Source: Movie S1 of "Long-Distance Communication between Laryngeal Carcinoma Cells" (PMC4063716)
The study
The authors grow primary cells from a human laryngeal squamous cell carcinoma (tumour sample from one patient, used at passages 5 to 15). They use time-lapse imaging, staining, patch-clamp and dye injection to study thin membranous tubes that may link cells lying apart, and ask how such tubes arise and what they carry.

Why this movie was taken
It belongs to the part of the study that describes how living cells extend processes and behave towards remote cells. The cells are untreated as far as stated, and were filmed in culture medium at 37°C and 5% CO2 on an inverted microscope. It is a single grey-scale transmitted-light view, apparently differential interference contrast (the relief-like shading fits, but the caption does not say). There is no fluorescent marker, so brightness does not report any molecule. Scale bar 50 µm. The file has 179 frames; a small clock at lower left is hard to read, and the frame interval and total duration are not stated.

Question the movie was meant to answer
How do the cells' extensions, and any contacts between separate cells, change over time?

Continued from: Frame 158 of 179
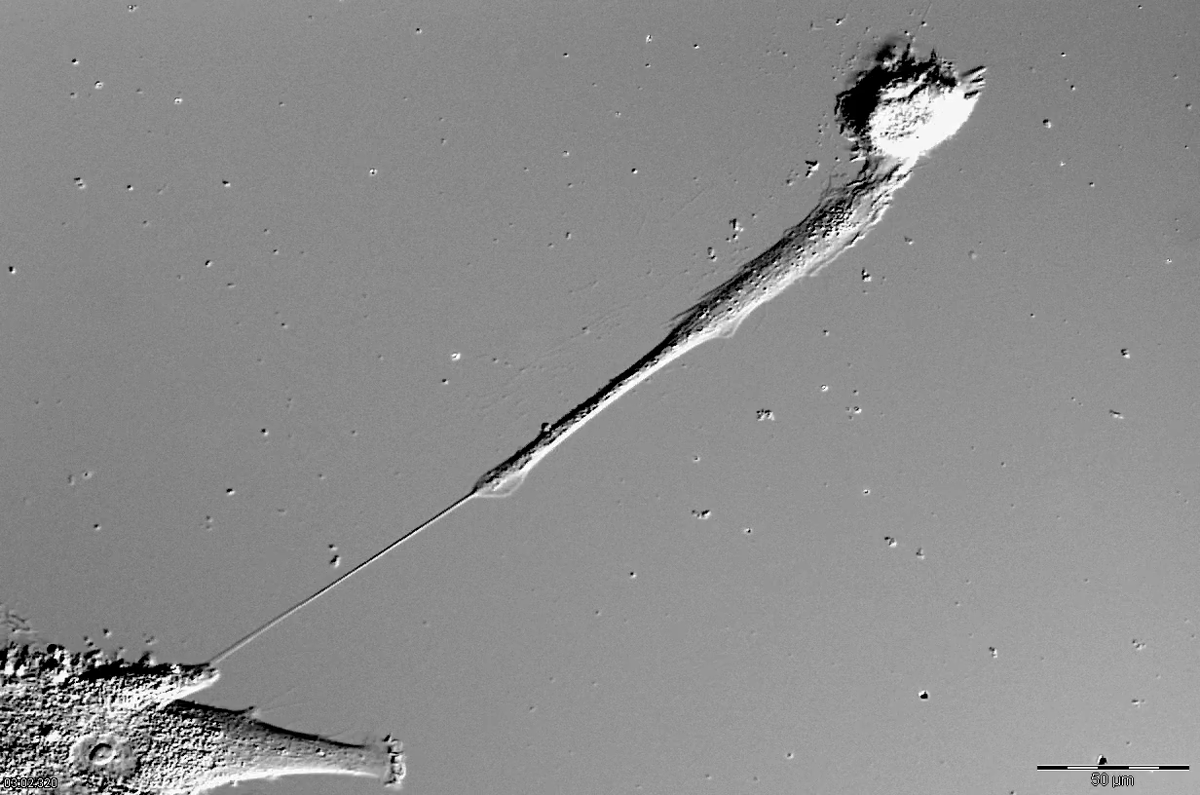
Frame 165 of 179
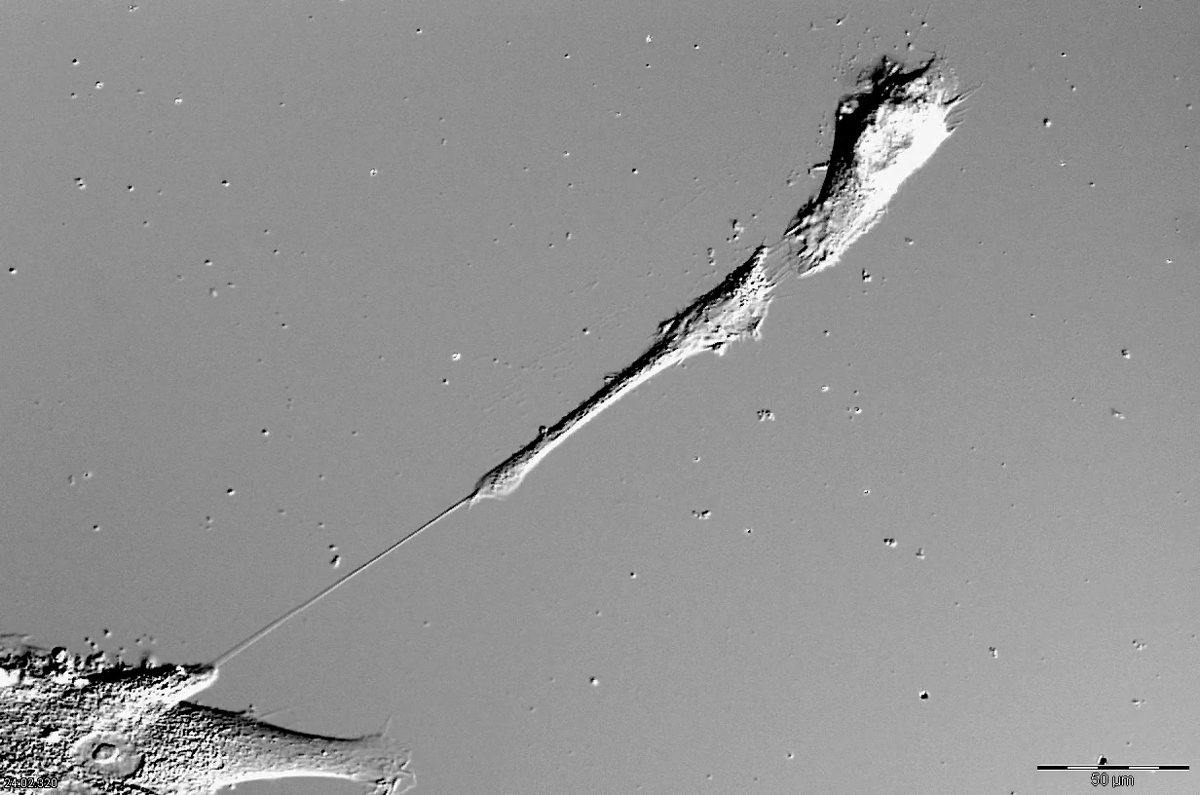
The contact gives way, and the two cells part with several fine threads between them. First the remote cell stops being compact: over successive intervals it spreads a smooth lamella toward the arm, shifting their boundary about 40 µm back along it (about 2 µm/min). The arm's tip withdraws or is overrun while its flanks ruffle and sprout spikes farther back. A gap of roughly 10 µm then opens within one recorded interval. Contact inhibition of locomotion, in which touching cells stop ruffling and contract, can end in such an abrupt parting as tension across the contact is released (PMC4761371), but the remote cell's advance onto the arm does not fit it well, and simple adhesion failure is possible.

The threads were probably drawn out from contact points as the cells separated; whether they are hollow is unclear. The parting argues against extensive fusion, although the remote cell could have kept part of the arm.

The tether's root, junction and shaft particle hardly move, so adhesions along the arm probably absorb the recoil. The remote cell's spreading makes simple detachment from the dish unlikely. The tongue's folded tip flattens into thin sheet.

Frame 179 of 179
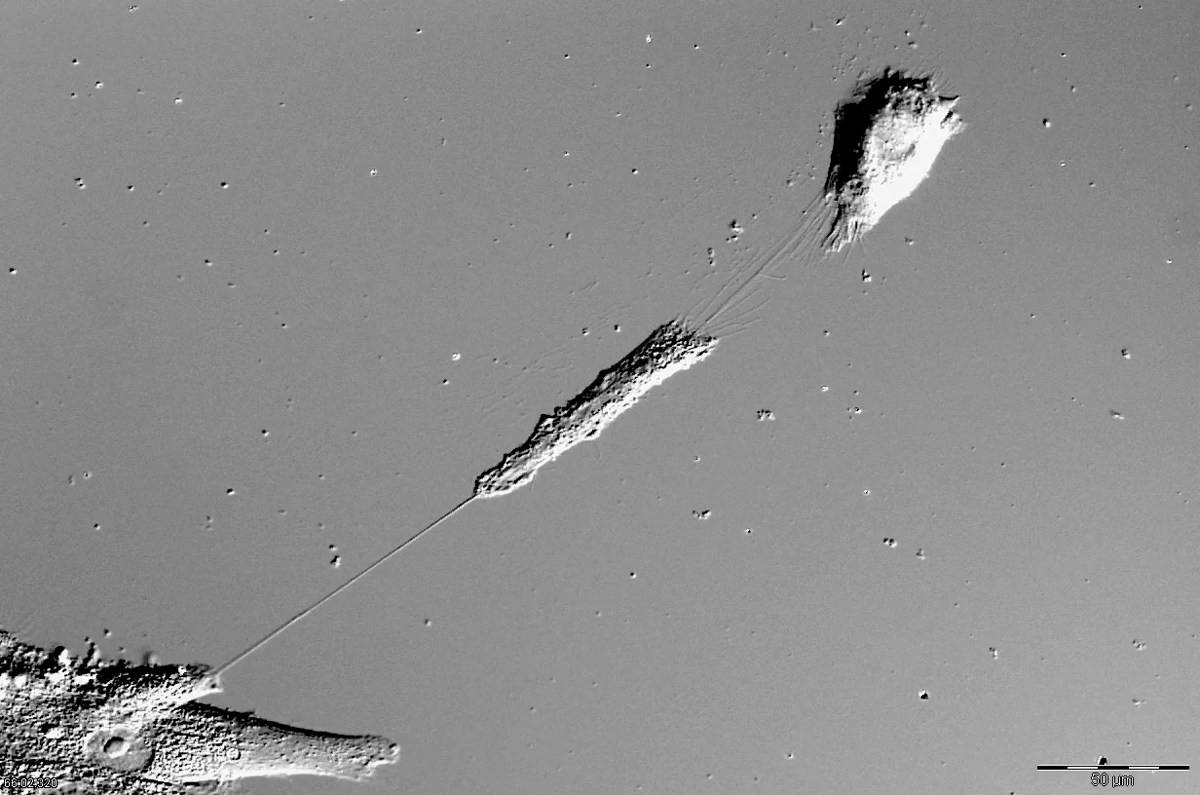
The two cells complete a thread-drawing separation: the gap widens to roughly 45-50 µm and fine threads lengthen across it. The arm withdraws first, by about 25-30 µm and half of it in the first four intervals, while the remote cell keeps a broad, blunt front. That front then falls back about 13 µm, mostly within one recorded interval near the end, leaving finger-like streaks and drawing out a second fringe of threads. Withdrawal is therefore sequential rather than mutual.

The arm's cytoplasm gathers into a thicker, blunt cylinder, probably through actomyosin contraction, while its junction with the tether stays fixed, so this part shortens against a held rear.

At least one straight thread appears to span the gap, while others bow or splay, suggesting unequal tension or substrate attachment. Threads of this kind are still present about 42 minutes after the parting. This supports tube-like links arising from separation, as in the dislodgement route described for tunnelling tubes (PMC4710989), but not that these are hollow or carry anything.

The tongue also loses its thin tip. The arm coarsens as it contracts, and the remote cell's once smooth lamella is granular too, but the main body's texture does not change. Shared stress during filming remains possible but is not shown.

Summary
The carcinoma cell explores with broad, probably actin-driven fans that advance only where adhesions hold; otherwise contraction or recoil strips them back to spikes, threads and tethers. The movie's clock steps 3 minutes per frame, from 432 to 897 min (frames 1-156). It restarts from zero at frame 157, where the field is re-centred, and ends at 66 min; the time lost between is unknown but probably short. The arm's tip advanced in bursts, roughly 115 µm by the time of contact (about 0.25 µm/min). Meanwhile a smooth patch that opened between arm and flank lamella from about frame 20 widened into a trough near frame 48. The remaining strut broke between frames 58 and 59 (about 170 min in), and the lamella became a tongue. From about frame 98 (291 min), the arm's proximal shaft thinned into a straight tether about 1 µm wide, while thick cytoplasm stayed in its distal part. The arm touched the remote cell at frame 147 (438 min), first by a thin spike that broadened into a neck within one interval. Contact lasted at least 48 recorded minutes. The remote cell then spread, the pair parted between frames 164 and 165, and threads lengthened across a 45-50 µm gap by frame 179.

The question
The movie answers this partly. It clearly shows that extensions are dynamic: fans advance, fold and withdraw (frames 1-98), and a broad arm thins to a long tether (98-156). It also shows one apparent contact forming (147-148) and being lost (164-165), with fine threads drawn out on separation and lasting at least 42 min. Long thin links here arise by thinning or withdrawal; the only thin outgrowth that bridged cells was the few-micrometre spike of first touch. Related work describes both outgrowth of filopodia or lamellipodia and dislodgement of abutted cells as routes to tunnelling tubes (PMC4710989). It does not show whether the contact was adhesion, overlap or limited fusion, whether threads or tether are hollow, or whether the arm steered. I found no swelling clearly travelling along this tether, whereas granules visibly travel along a similar tube in the study's Movie S2. It is one encounter, and the number of cells in the main body remains uncertain.

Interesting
1. The arm's distal part keeps ruffling and later contracts, with no nucleus visible there, beyond a tether about 100 µm long. It may be behaving as a nearly autonomous cytoplast; cells without nuclei can still polarise and migrate on flat surfaces (PMC7500557). I am moderately sure of the behaviour, less of the independence. Nuclear and microtubule labelling, photobleaching across the tether, or laser-cutting it would test this.

2. The distal part shortens from about 180 to 90 µm (frames 156-179) while the tether's length hardly changes. Adhesions at their junction probably bear the load, because the tether itself can swing sideways and so seems not to be stuck down. I am fairly sure of the geometry, not the cause. Imaging paxillin with traction microscopy, or inhibiting myosin II with blebbistatin, would test it.

3. The compact remote cell spreads toward the arm after contact, before they part, and after parting the arm retreats first while the remote front holds until near the end. Contact may trigger spreading and then repulsion, but coincidence or shared stress is possible; confidence is low from one event. Compare many contacted and solitary cells, and block cadherin or Eph-ephrin signalling.

